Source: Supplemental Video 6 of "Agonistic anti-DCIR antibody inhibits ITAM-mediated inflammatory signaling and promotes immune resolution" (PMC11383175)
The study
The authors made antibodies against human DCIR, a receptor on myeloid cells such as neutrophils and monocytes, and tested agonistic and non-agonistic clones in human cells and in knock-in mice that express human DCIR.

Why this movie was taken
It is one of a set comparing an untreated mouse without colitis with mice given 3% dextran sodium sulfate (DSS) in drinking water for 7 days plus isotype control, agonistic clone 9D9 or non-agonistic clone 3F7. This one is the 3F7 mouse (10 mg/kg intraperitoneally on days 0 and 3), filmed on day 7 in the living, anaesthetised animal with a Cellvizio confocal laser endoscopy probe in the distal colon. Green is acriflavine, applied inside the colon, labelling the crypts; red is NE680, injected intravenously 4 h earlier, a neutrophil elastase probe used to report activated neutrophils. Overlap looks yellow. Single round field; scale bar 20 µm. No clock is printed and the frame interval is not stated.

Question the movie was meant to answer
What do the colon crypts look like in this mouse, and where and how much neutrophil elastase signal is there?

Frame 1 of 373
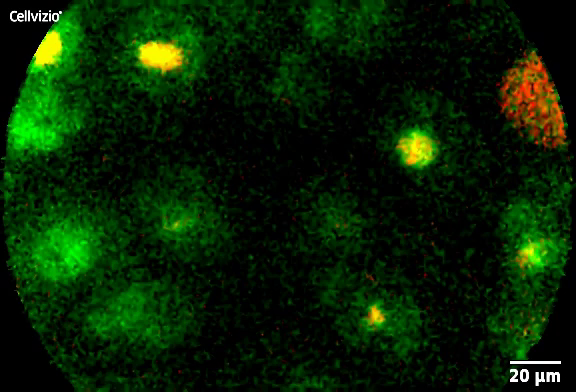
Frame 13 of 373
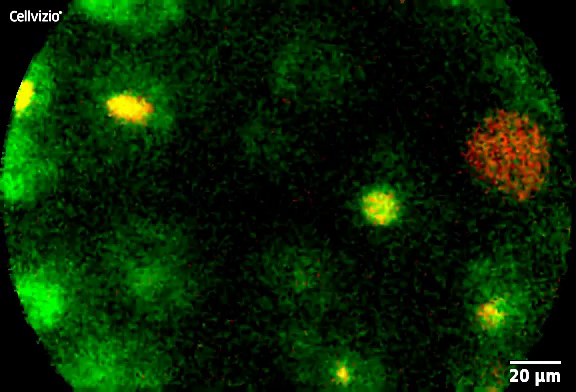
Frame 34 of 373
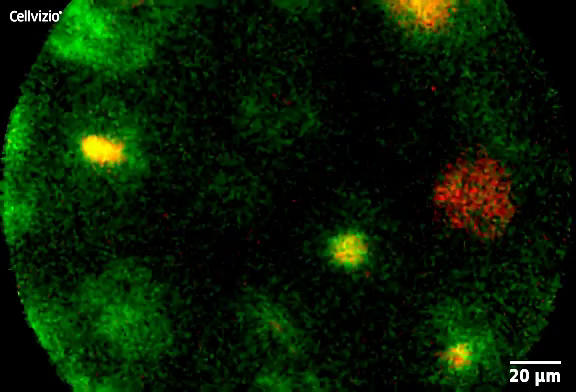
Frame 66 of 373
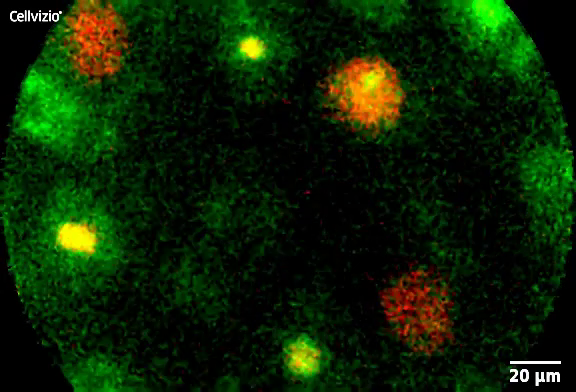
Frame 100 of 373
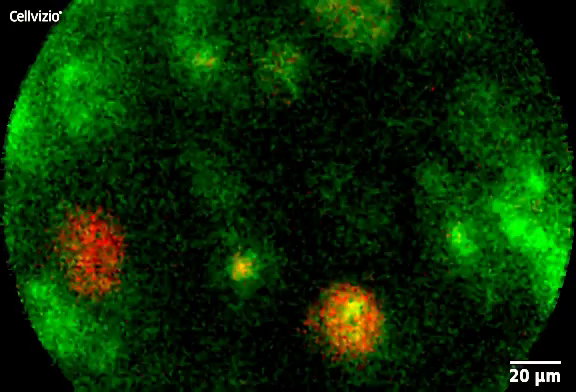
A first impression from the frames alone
Elastase-rich, acriflavine-poor bodies recur at crypt scale and may be crypts sealed from the gut lumen but supplied from the blood. The frames show several smooth round or oval bodies about 25-36 µm across, with strong probe, faint acriflavine and no stained rim. They lie among crypts that did take up acriflavine, so poor dye delivery to the whole area is not enough to explain them. The probe was given intravenously and the dye inside the colon, so the two report access from opposite sides. Bodies with only probe could be crypts plugged at the mouth yet reached by probe or neutrophils from the blood side, and dye-only crypts the reverse. The dye ratio may therefore map crypt sealing as well as neutrophil content. Diet autofluorescence, probe excreted into the gut, or loose luminal debris could look the same.

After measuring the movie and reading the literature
Colitis crypts filled with elastase but little dye
In this inflamed mouse colon, 4 of 15 large crypt-sized bodies glow with a neutrophil-enzyme probe but hold little of the dye put into the gut; the paper's own figures already show such bodies, and nothing in the movie tests whether these crypts are sealed.

Sealing cannot be tested in this movie: there is no view of a crypt mouth, no inert tracer, no depth scan and no section. What can be tested is whether the bodies exist and keep their colour.

They do exist. Of 15 tracked bodies over 18 µm, 4 are clearly dye-poor (green/red 0.20-0.50, 28-32 µm across), 2 are intermediate and 9 are dye-rich (1.09-2.15). Colour varies far less within a body than between bodies and does not depend on distance from the centre, so uneven illumination did not make the contrast. Some results cut the other way. Three of the four have green above their surroundings, so they are not dye-free. The margin body's red and green moved in opposite directions, with a ratio of 0.21-0.43. Larger bodies also tend to be redder.

The bodies travel with their neighbours, keeping mutual distances to a median of 1.6 µm while moving 47 µm. That argues against free debris, not against a plug stuck in place. Among three other movies with these dyes, the isotype colitis mouse repeats it (9 of 12 bodies, though smaller), the naive mouse has none, and the 9D9 mouse has one body, dye-rich. In another colitis movie, crypt-sized bodies label green after anti-DCIR antibody and on average show almost no far-red. This makes chow fluorescence less likely without excluding it.

The simplest account is crypt lumens packed with neutrophils or released elastase, in mucosa losing its stainable epithelium. That identity is inferred. The paper says much of this: it names crypt abscesses, scores crypts lacking acriflavine and probe in crypt lumens, and shows red-only bodies beside yellow ones. PMC7070059, with the same probe and dye, uses almost the same criteria.

The most telling evidence against reading sealing from colour is Fig 7C 'Minor', where red lumens sit inside green walls. Depth may contribute, but fading bodies generally kept their ratio or became greener. Neutrophils in these mice also carry tdTomato, which may leak into green (inference), and acriflavine binds cells, so green is not a clean measure of access.

What is left is a per-body colour difference in one mouse of each treatment, within a known severity feature. Whether some abscessed crypts are closed to the lumen remains open.

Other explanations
1. Crypt sealed from the lumen but reached from the blood (first reader), about 10%. Needed tests not possible here: inert topical tracer, view of the mouth, sections. For: colour is mostly a property of the body and neighbours differ. Against: weak green in 3 of 4; red lumens inside green walls in Fig 7C. Acriflavine binds, so low signal need not mean low access.

2. Depth (topical green dye or 488 nm light reaches less deep than far-red), about 12%, and may add to the best explanation. For: no rim, blurred edges, the margin body's changing ratio (-0.71). Against: in most tracks both colours fall together, and fading bodies became greener, not redder (G/R 1.12-1.94 and 0.92-1.35); the reddest stayed 0.20-0.26 while red fell from 195 to about 110-136. No depth scan was taken.

3. Chow autofluorescence or debris, about 6%. No probe-free control exists. Against: saline wash; motion with tissue; absent in naive; Video 2 bodies average far-red 6.0 versus 3.7 around them. Two late, small detections at the field edge in Video 2 did have strong red (94 and 65), possibly vessels; that display is scaled to bright vessels and the bodies may be a different kind.

4. Display or field non-uniformity alone, about 2%: position does not predict colour.

Confound: knock-in neutrophils carry IRES-tdTomato, which may leak into the green band (inference, untested), so green need not be acriflavine.

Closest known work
Nearest: PMC7070059 (opened; its figures not viewed). Same probe, dye, DSS model and CLE; its table includes '>50% of crypts lack acriflavine staining; high NE680 signal in crypt lumen'. Same: dye loss with lumenal elastase is a named severity feature. Left as new: only the per-body ratio and its stability in one movie; the sealing idea is untested.

PMC9802210 (opened): intravital neutrophil imaging in DSS colon; describes neutrophils accumulating in crypts as abscesses; no two-sided dye test in the passages read.

PMC5803490 (opened): dual-band CLE method in DSS mice with a 10-70 µm optical section; relevant to depth only.

Searches on sealed or plugged crypts with dye exclusion returned no match (titles and openings only).

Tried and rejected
- Field non-uniformity: G/R is not tied to radius.
- Duplicated frames and gross saturation: none.
- Depth drift turning yellow bodies red: fading bodies kept their ratio or became greener. The margin body is an exception to joint fading (-0.71), so depth stays a partial rival.
- Floating debris: bodies move with tissue; debris stuck to tissue is not excluded.
- Crypt spacing is weak evidence: nearest-neighbour median 32.8 µm here versus 35.6 µm between naive lumens, with different detectors. The naive lumen diameter (median 15 µm) is probably an underestimate, so distension is not claimed.

